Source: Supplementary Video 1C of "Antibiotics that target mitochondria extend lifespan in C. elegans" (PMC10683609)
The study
The authors give adult C. elegans (N2 Bristol wild type) compounds that act on mitochondria or metabolism, and assess survival, lipofuscin autofluorescence, ATP content, body movement and contraction of the pharynx (the muscular feeding organ). Worms are kept at 20°C on solid NGM plates with FUdR, which stops laid eggs hatching, and are fed heat-killed E. coli OP50.

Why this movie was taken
It is one of three videos (1A to 1C) from the doxycycline experiment, which compared vehicle control, 13 µM and 130 µM. The caption does not name the condition; from the order it is probably 130 µM doxycycline, but this is not certain. Treatment began in young adults and lasted about 14 days (the methods say 13 days). One panel, transmitted light, EVOS imaging system, no fluorescent marker; colours are not a reporter. The frame interval is not given and no clock is printed. There is a scale bar at lower left, but its label is not clearly legible.

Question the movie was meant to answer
At this age and under this treatment, does the worm move its body, does its pharynx contract, and in what manner?

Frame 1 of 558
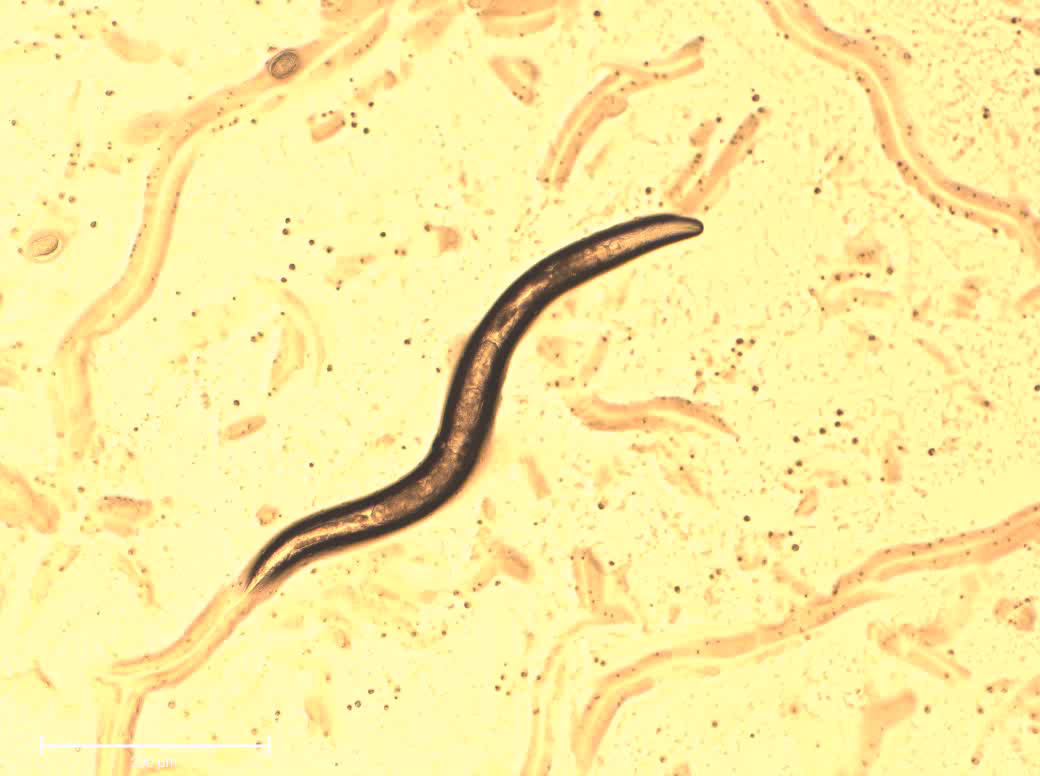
The system is one adult C. elegans and its two muscle pumps. Body-wall muscle in dorsal and ventral bands contracts alternately under motor-neuron control, and the resulting bends travel along the body and push it over the agar. The pharynx, a separate muscular tube in the head, contracts rhythmically to draw in bacteria, and its terminal bulb grinds them. Both depend on ATP and, in other work, both weaken with age. Doxycycline, probably the treatment here, can inhibit mitochondrial ribosomes and so limit production of respiratory-chain subunits. The movie tests whether locomotion and pumping persist after about two weeks of exposure.

The worm now holds a shallow S-shape, with dorsal and ventral muscle apparently shortened in alternating regions, and its body is full and smoothly outlined rather than collapsed. The blunt end with a pale zone behind its tip is probably the head and pharynx; the opposite end tapers into the tail. A groove in the agar leads away from that tail, so the worm probably crawled forward to this spot. The darker, granular midbody is mainly intestine and gonad. Two oval bodies nearby are probably unhatched eggs, as expected with FUdR. A single frame cannot show whether either muscle system is active.

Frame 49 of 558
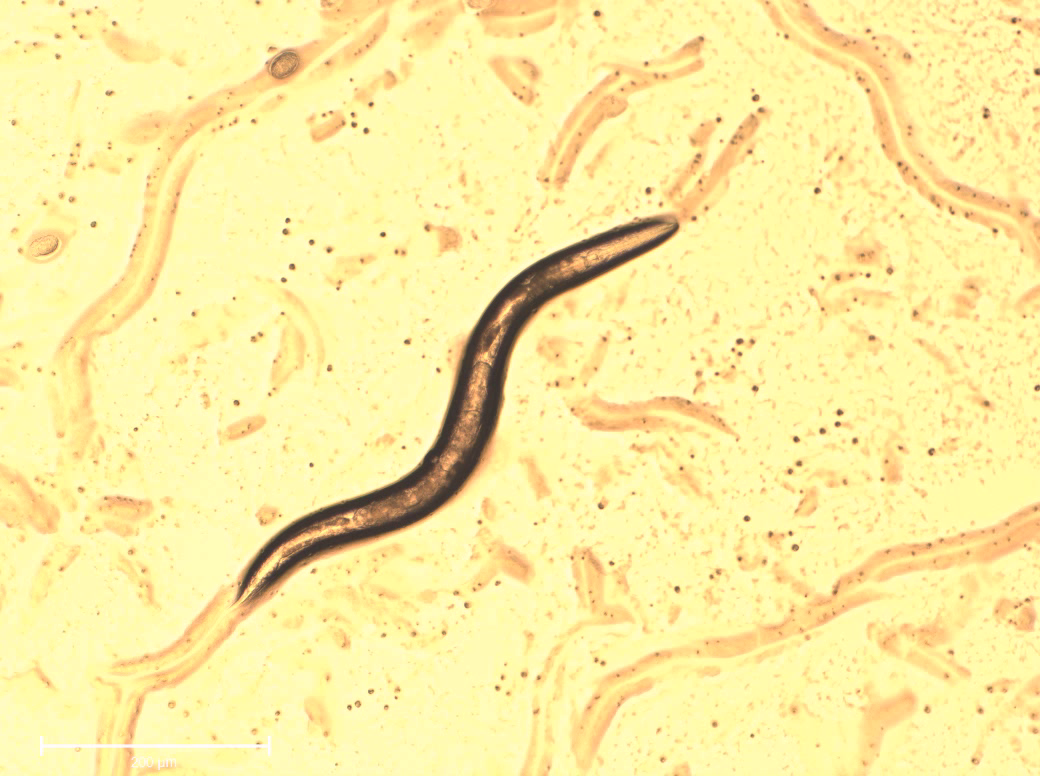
The worm's two muscle pumps are both working: the pharynx contracts from the start, and after a quiet stretch the body wall begins to back the animal up. In the round terminal bulb at the back of the pharynx, the dark grinder jerks toward the intestine and springs back within about five frames, four times in this interval. The first two of these pumps come while the trunk is still, so they are not dragged by crawling. Radial muscle of the bulb probably pulls the grinder plates at each beat, as in other work (PMC4791602).

Meanwhile head muscles alone straighten the curled nose. From about frame 30 the head, midbody and tail then shift tailward by roughly 2–4% of body length, fastest near frame 39, and the tail slides into the groove behind it. The nearby eggs stay put, so this is not plate drift. The trunk largely follows its own S-shape, as expected when bends travel from tail to head and push against the agar. In other work, AVA command interneurons and A-type motor neurons drive such reversals; that circuit is probably active here, but the trigger is unknown. Presumably both muscles still have enough ATP for this work. Because grooves lie at both ends, they do not settle how the worm arrived.

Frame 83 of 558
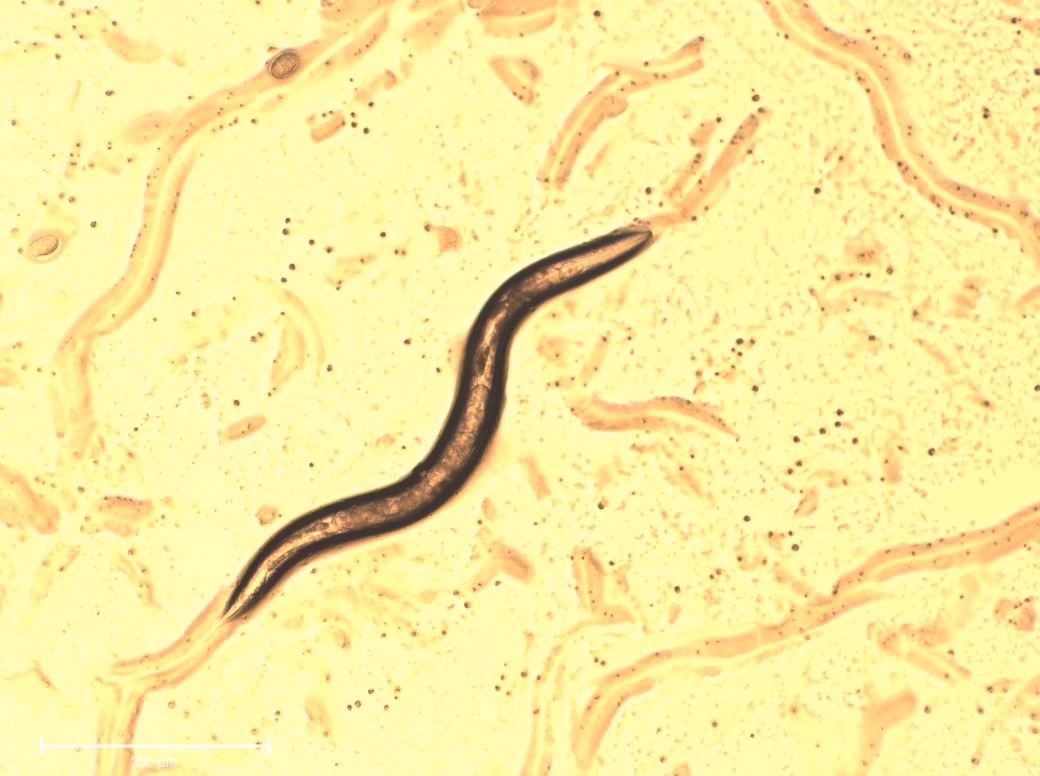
The body-wall muscles keep the reversal going as a slow, fairly steady backward glide rather than a single twitch. The head withdraws from its groove by roughly 5% of body length and leaves it empty, while the tail moves a little less and pushes farther into the groove behind. The trunk slides through bends that stay nearly fixed on the agar, so relative to the body's own tissue the bends shift toward the head. This supports a coordinated reversal wave, probably maintained by A-type motor neurons.

The head's slightly larger displacement may reflect slight deepening of the bends or shortening of the body; the difference is too small to choose between them. The groove probably limits sideways slip, helping small muscle forces produce backward movement. Without a frame interval, slow cannot be equated with weak.

The pharynx goes on pumping while the worm backs up: the grinder flicks toward the intestine and returns three more times, 8 to 12 frames apart. The pharyngeal rhythm therefore runs alongside locomotion instead of stopping for it. Opening of the lumen farther forward, in the corpus, is not resolved, so the grinder is the only visible report of each pump.

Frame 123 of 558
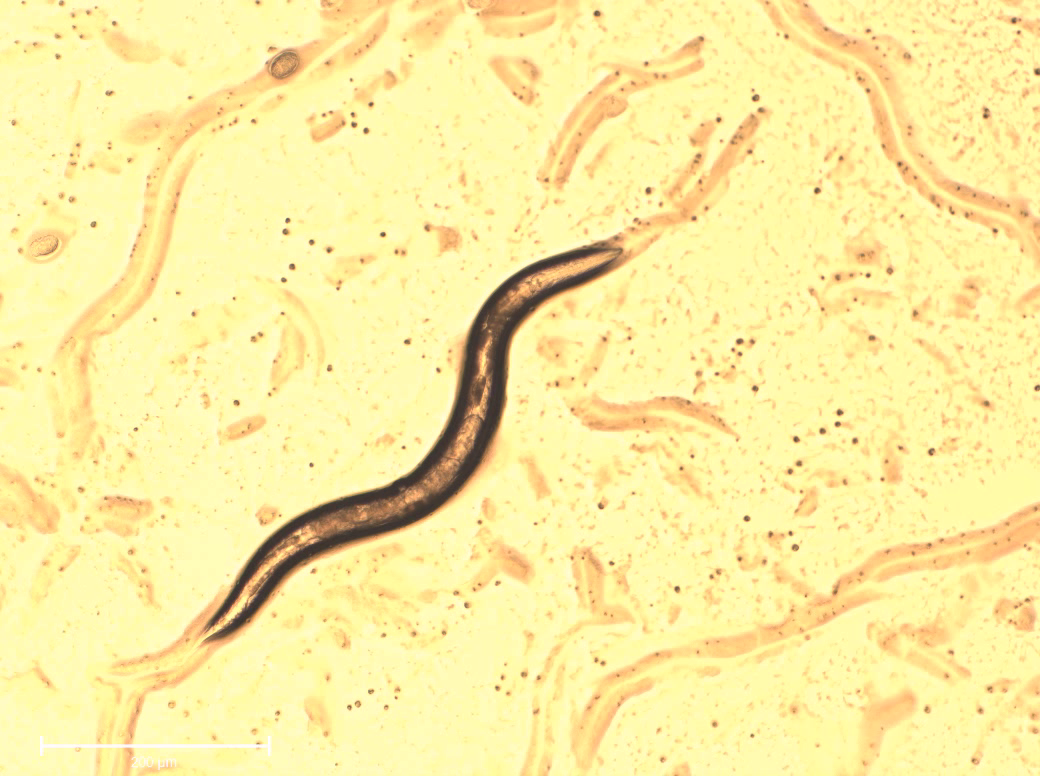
The worm's reversal circuit is still engaged: the body-wall muscles carry the animal backward by another 5% or so of its length without a pause or a switch to forward crawling. The glide speeds up to almost twice its earlier rate near frame 98 and then eases again. Granular material in the midbody travels tailward through bends that remain almost fixed on the agar. This again means that tissue slides through the bends, with muscle on each side having to shorten and relax in turn as it passes. The tail goes deeper into the existing groove rather than forming a strong new bend, so the groove probably steers it, and tail muscles need contribute little sideways force.

The persistence favours sustained drive to the A-type motor neurons over a brief flinch, though neurons are not observed. It also shows that coordination survives at this age and treatment, but not whether speed or force is normal.

The pharynx pumps five times, about every 9 or 10 frames, with the grinder snapping back toward the intestine each time. In other work, mechanical disturbance slows pumping (PMC10973875); brisk pumping during this reversal therefore makes a touch-like alarm response less likely, without excluding it.

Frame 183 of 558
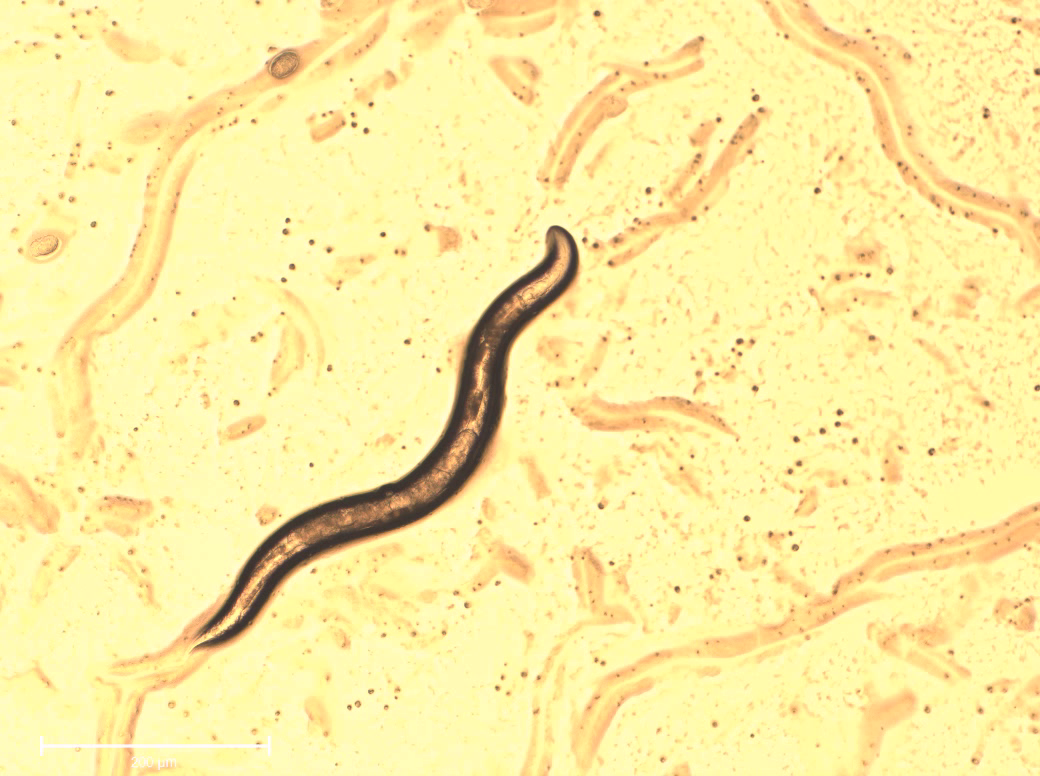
The worm's backward run is fading, and its head muscles take over with a deep bend to one side. The trunk and tail slip only about another 2% of body length tailward, mostly early in the interval, and then hold their S-shape almost still. Meanwhile the nose leaves its groove and curls over open agar, slowly at first and fastest at the end, until it forms a hook.

Muscle on the inside of the hook is probably shortening while the opposite side relaxes. Head muscles have partly separate motor control, so they can bend while the trunk rests. In other work, reversals often end in a head bend that reorients the worm, through neurons such as SMD and RIV (PMC3614513). This could be that, or just a large exploratory head swing; whether the worm next crawls forward will help decide.

Strong, graded bending shows that the head muscles remain usable. The pharynx bends passively with the head but also keeps its own beat: the grinder flicks back about five times, 10 to 15 frames apart. The pharyngeal rhythm thus continues as the trunk stops and the head curls, as expected of a muscle with its own pacemaking and nerve supply.

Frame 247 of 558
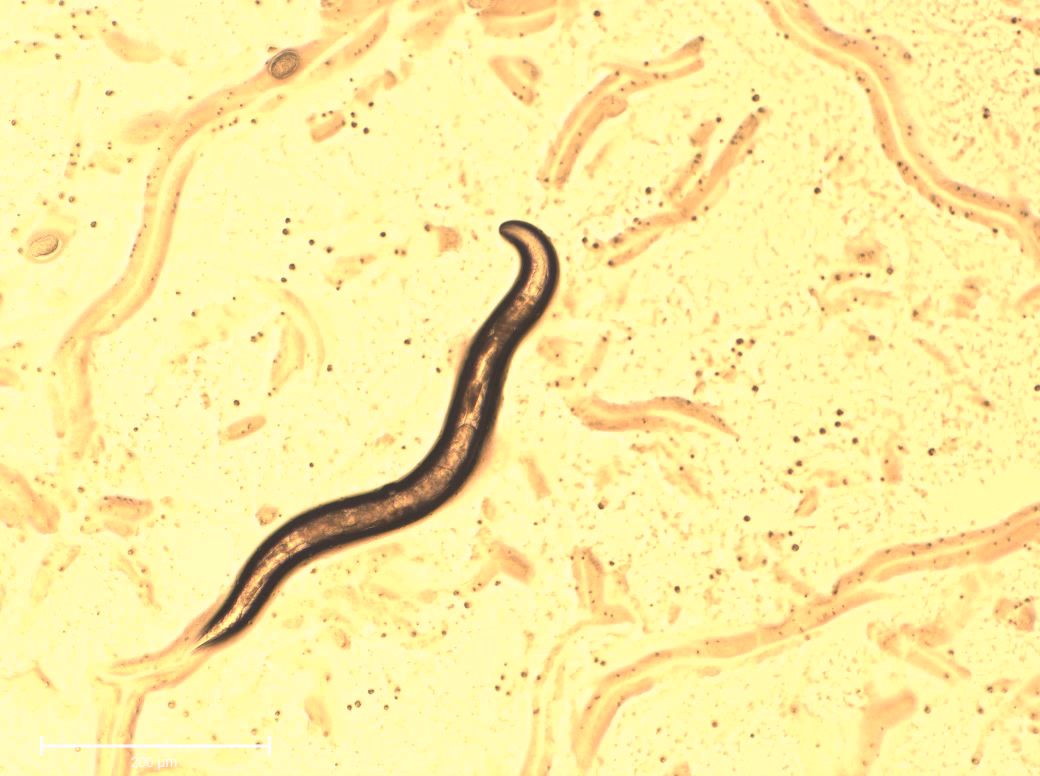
The worm's head muscles are active mainly on their own, and only at the end does the trunk start to follow. The earlier hook first relaxes until the head is nearly straight, then the head bends again to the same side, ending deeper than before and drawing in the neck. The likely cause is alternating activation of opposing head muscles: those on the outside of the hook shorten or the inside ones relax, then the balance reverses. The trunk stays parked for most of the interval. From about frame 222 tissue in the front of the trunk begins to slide headward, and by about frame 240 the tail joins it, though the total is only about 1% of body length or less.

The reversal has therefore ended, and a forward crawl is just starting as the second bend deepens. Front tissue moving before the tail fits a forward wave, which in other work is driven by B-type motor neurons. Repeated head swings of this kind can also help worms sample their surroundings, so a reorienting turn and sampling both remain possible.

The pharynx pumps about four times, but more sparsely than during the reversal, with gaps of 12 to 26 frames between grinder flicks.

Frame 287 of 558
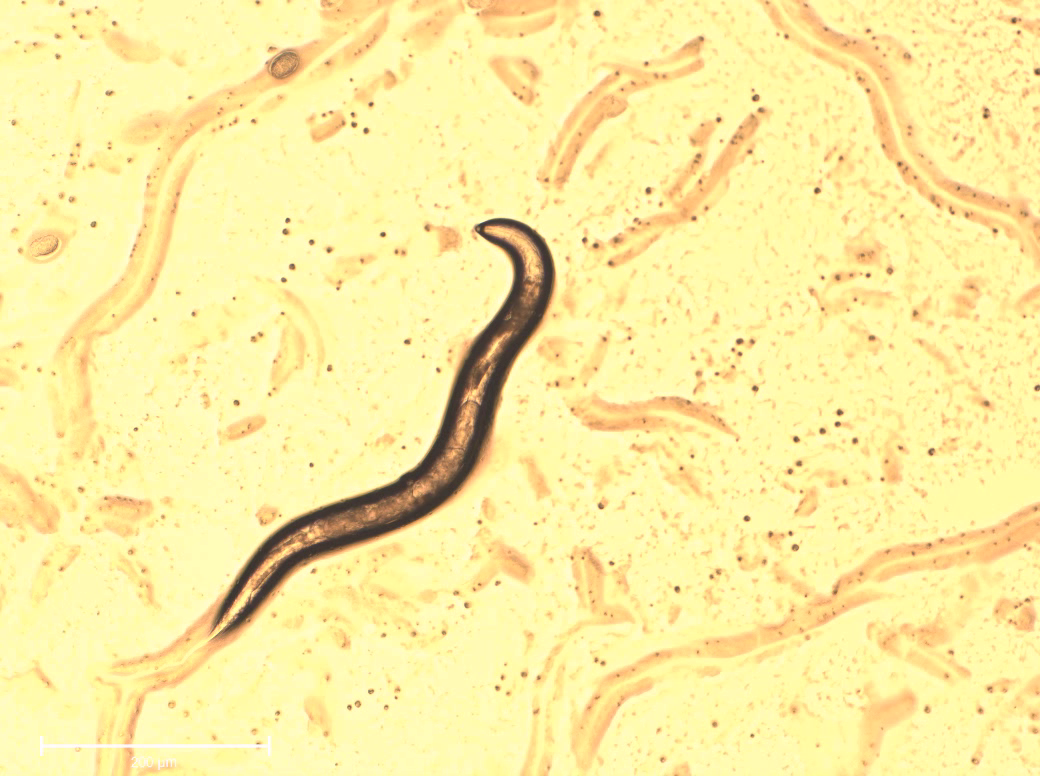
The worm's locomotor system is now in full forward crawling. Head muscles first tighten the hook a little, then let it open slightly as the nose pushes ahead along the new heading. The trunk follows: granular midbody tissue slides headward by 3–4% of body length through bends that stay nearly fixed on the agar, gathering speed through the interval, and the tail withdraws from its groove by about 3%. Relative to the tissue, the bends therefore now pass toward the tail, the reverse of the earlier backward run.

In other work, AVB interneurons and B-type motor neurons drive forward crawling; they probably now outweigh the reversal circuit here. Reversal, head bending and advance on a new heading fit a reorienting turn, although the pause and repeated swings make it slow or irregular. Both crawling directions thus remain available.

The pharynx pumps only once, near frame 262, and then holds its grinder still for the rest of the interval. The bulb stays in view through the bend, so this looks like a real pause in feeding rather than lost visibility. Whether forward drive, the bent neck or an ordinary lapse in rhythm causes it is unknown.

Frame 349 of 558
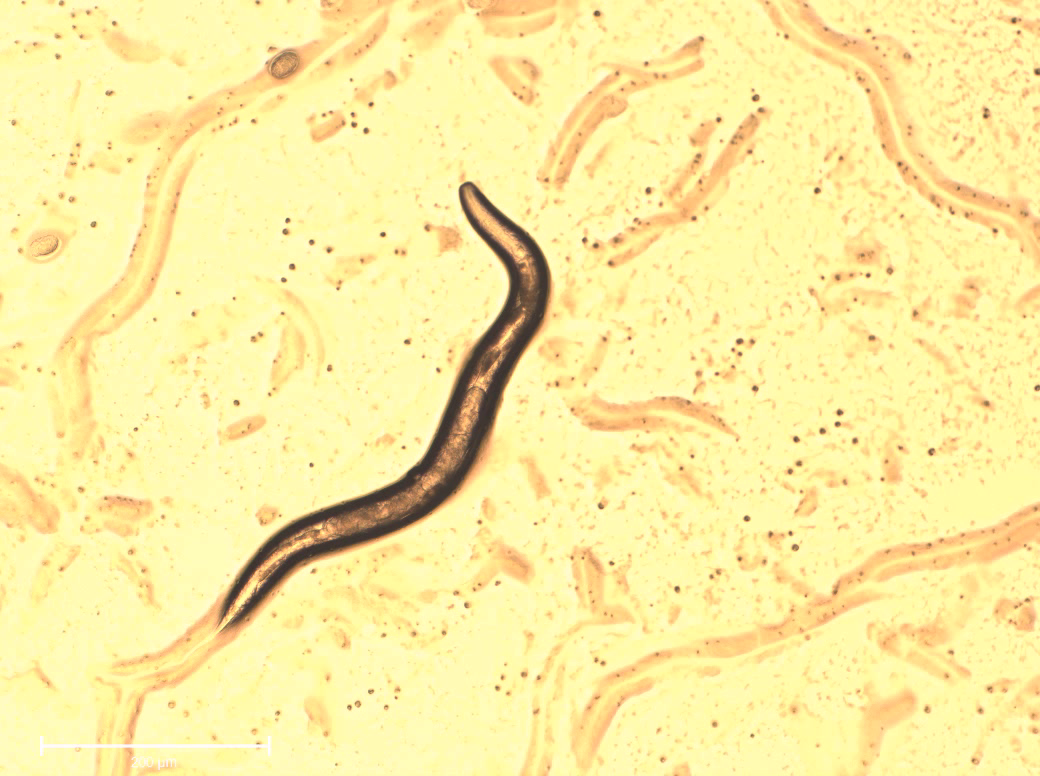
The worm's forward drive ends early in this stretch, while its head muscles keep working back and forth. Granular midbody tissue and the tail shift headward by only about 2% of body length, most of it before about frame 300 with one small spurt near frame 330, and the trunk otherwise holds its bends. The head hook first tightens slightly, then opens, partly re-curls and opens again. The fastest and largest opening comes last, leaving the nose pointing ahead with a slight opposite bend at its tip.

Muscle on the formerly inner side probably relaxes as the opposing side shortens, then the balance briefly reverses. In other work, SMD and RMD motor neurons control such head bending; they may be doing so here. The new tip bend could seed the next forward wave, but it has not yet spread into the trunk. Muscle fatigue, weak command-neuron drive or ordinary pausing could each explain why the run was not sustained.

The pharynx resumes pumping after its pause: the grinder flicks toward the intestine about four times from frame 303, some 13 or 14 frames apart. Pumps occur even while the head is deeply hooked, so bending alone does not block the pharynx.

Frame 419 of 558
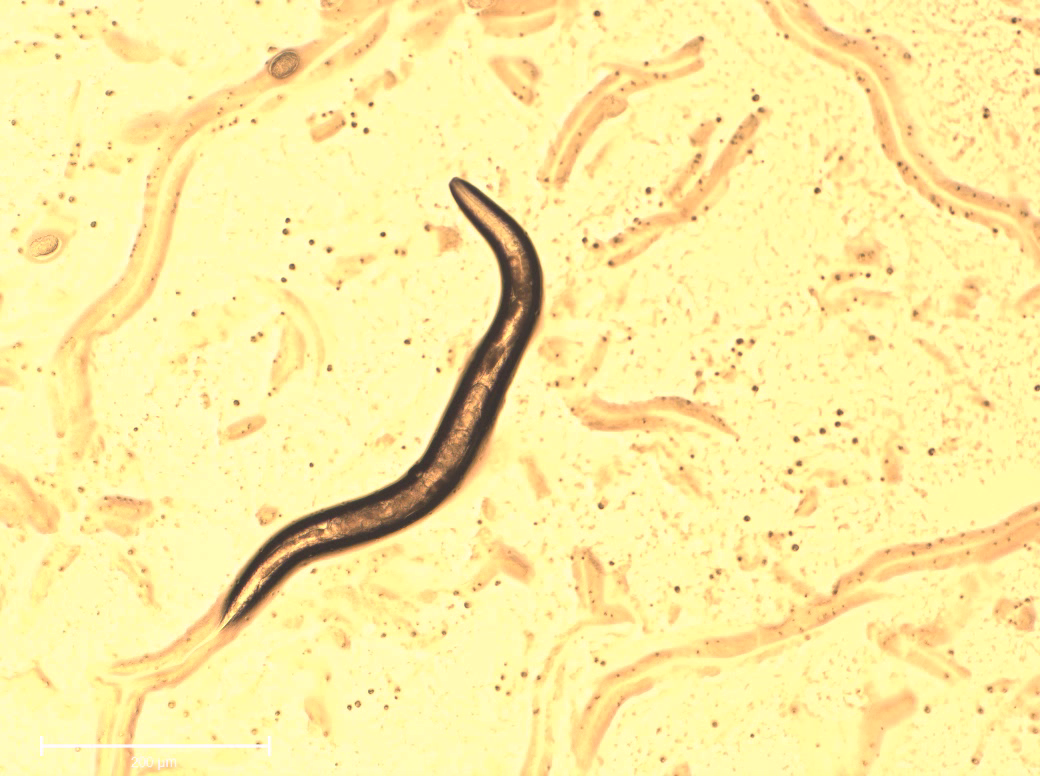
The worm's head motor system runs through a full side-to-side swing while the trunk stays parked. The small opposite bend at the nose tip first grows to take in most of the head, then reverses. The head swings back through straight into a hook on its usual side, which deepens and then opens quickly at the end. Dorsal and ventral head muscles therefore probably take turns shortening, and muscle on both sides can still drive a bend.

The trunk barely takes part: midbody tissue and the tail creep headward by less than about 1% of body length, much of it in one small spurt near frame 405. The bend left by the old hook becomes broader and lies about a quarter of the way along the body. The opposite tip bend did not seed a forward wave, as I had suggested it might. Head bending seems largely uncoupled from propulsion, probably because drive to the B-type trunk motor neurons is weak; trunk muscle weakness cannot be excluded. In other work, such swings also occur in paused, sampling worms.

The pharynx beats little here. The grinder flicks twice, near frames 374 and 384, and then rests until another pump is just beginning at the end, one of the longest gaps so far.

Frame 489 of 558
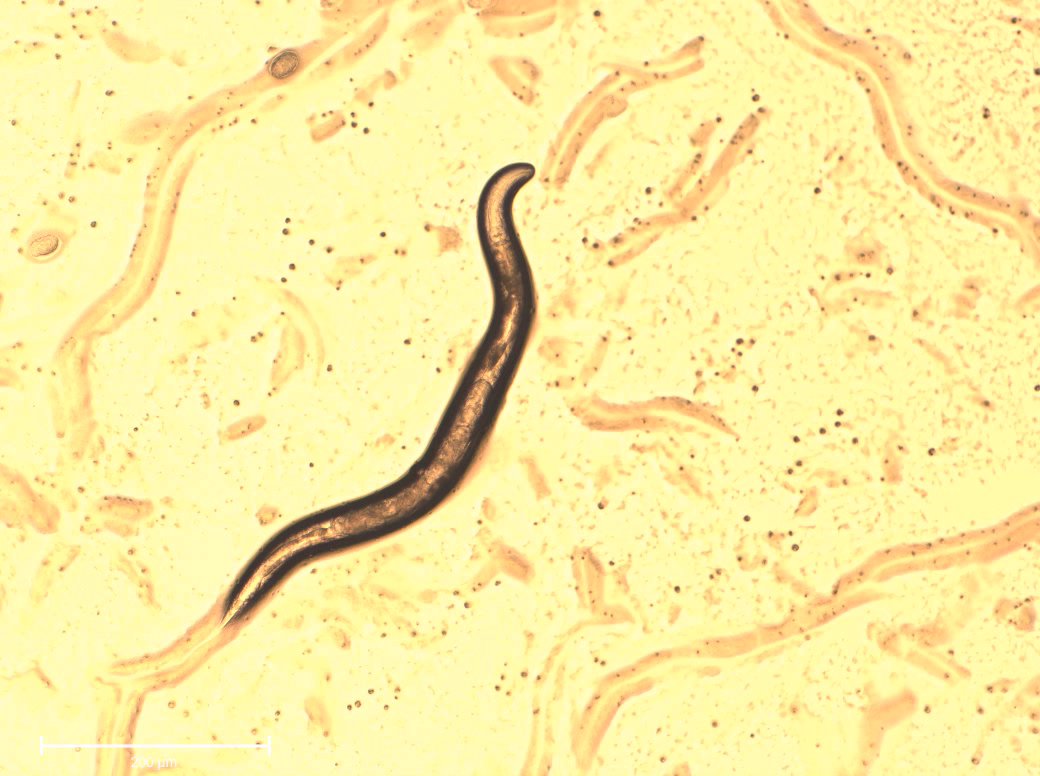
The worm's head motor system makes another swing, now into a pronounced hook on the side opposite its usual one, while the trunk nearly rests. The head first straightens quickly out of the old bend. Its tip then curves slightly the other way, holds, and partly straightens before curling decisively at the end. Muscle on the newly inner side probably shortens as the opposing side relaxes, with a brief reversal of that balance partway through. The usual side therefore reflects a bias in posture or drive, not inability of the opposing muscle to produce a strong bend.

Midbody tissue and the tail still creep headward by about half a per cent of body length, partly in a last small spurt near frame 480. The neck curve softens as the head swings, but no new wave passes into the trunk. This supports selective activity of head motor neurons with little propulsive drive, although weak trunk muscle remains possible.

Pharyngeal pumping recovers strongly: the grinder flicks toward the intestine about seven times, 8 to 14 frames apart, close to the pace seen during the reversal. The feeding muscle is thus most active again while the trunk is almost still, so its rhythm does not depend on crawling.

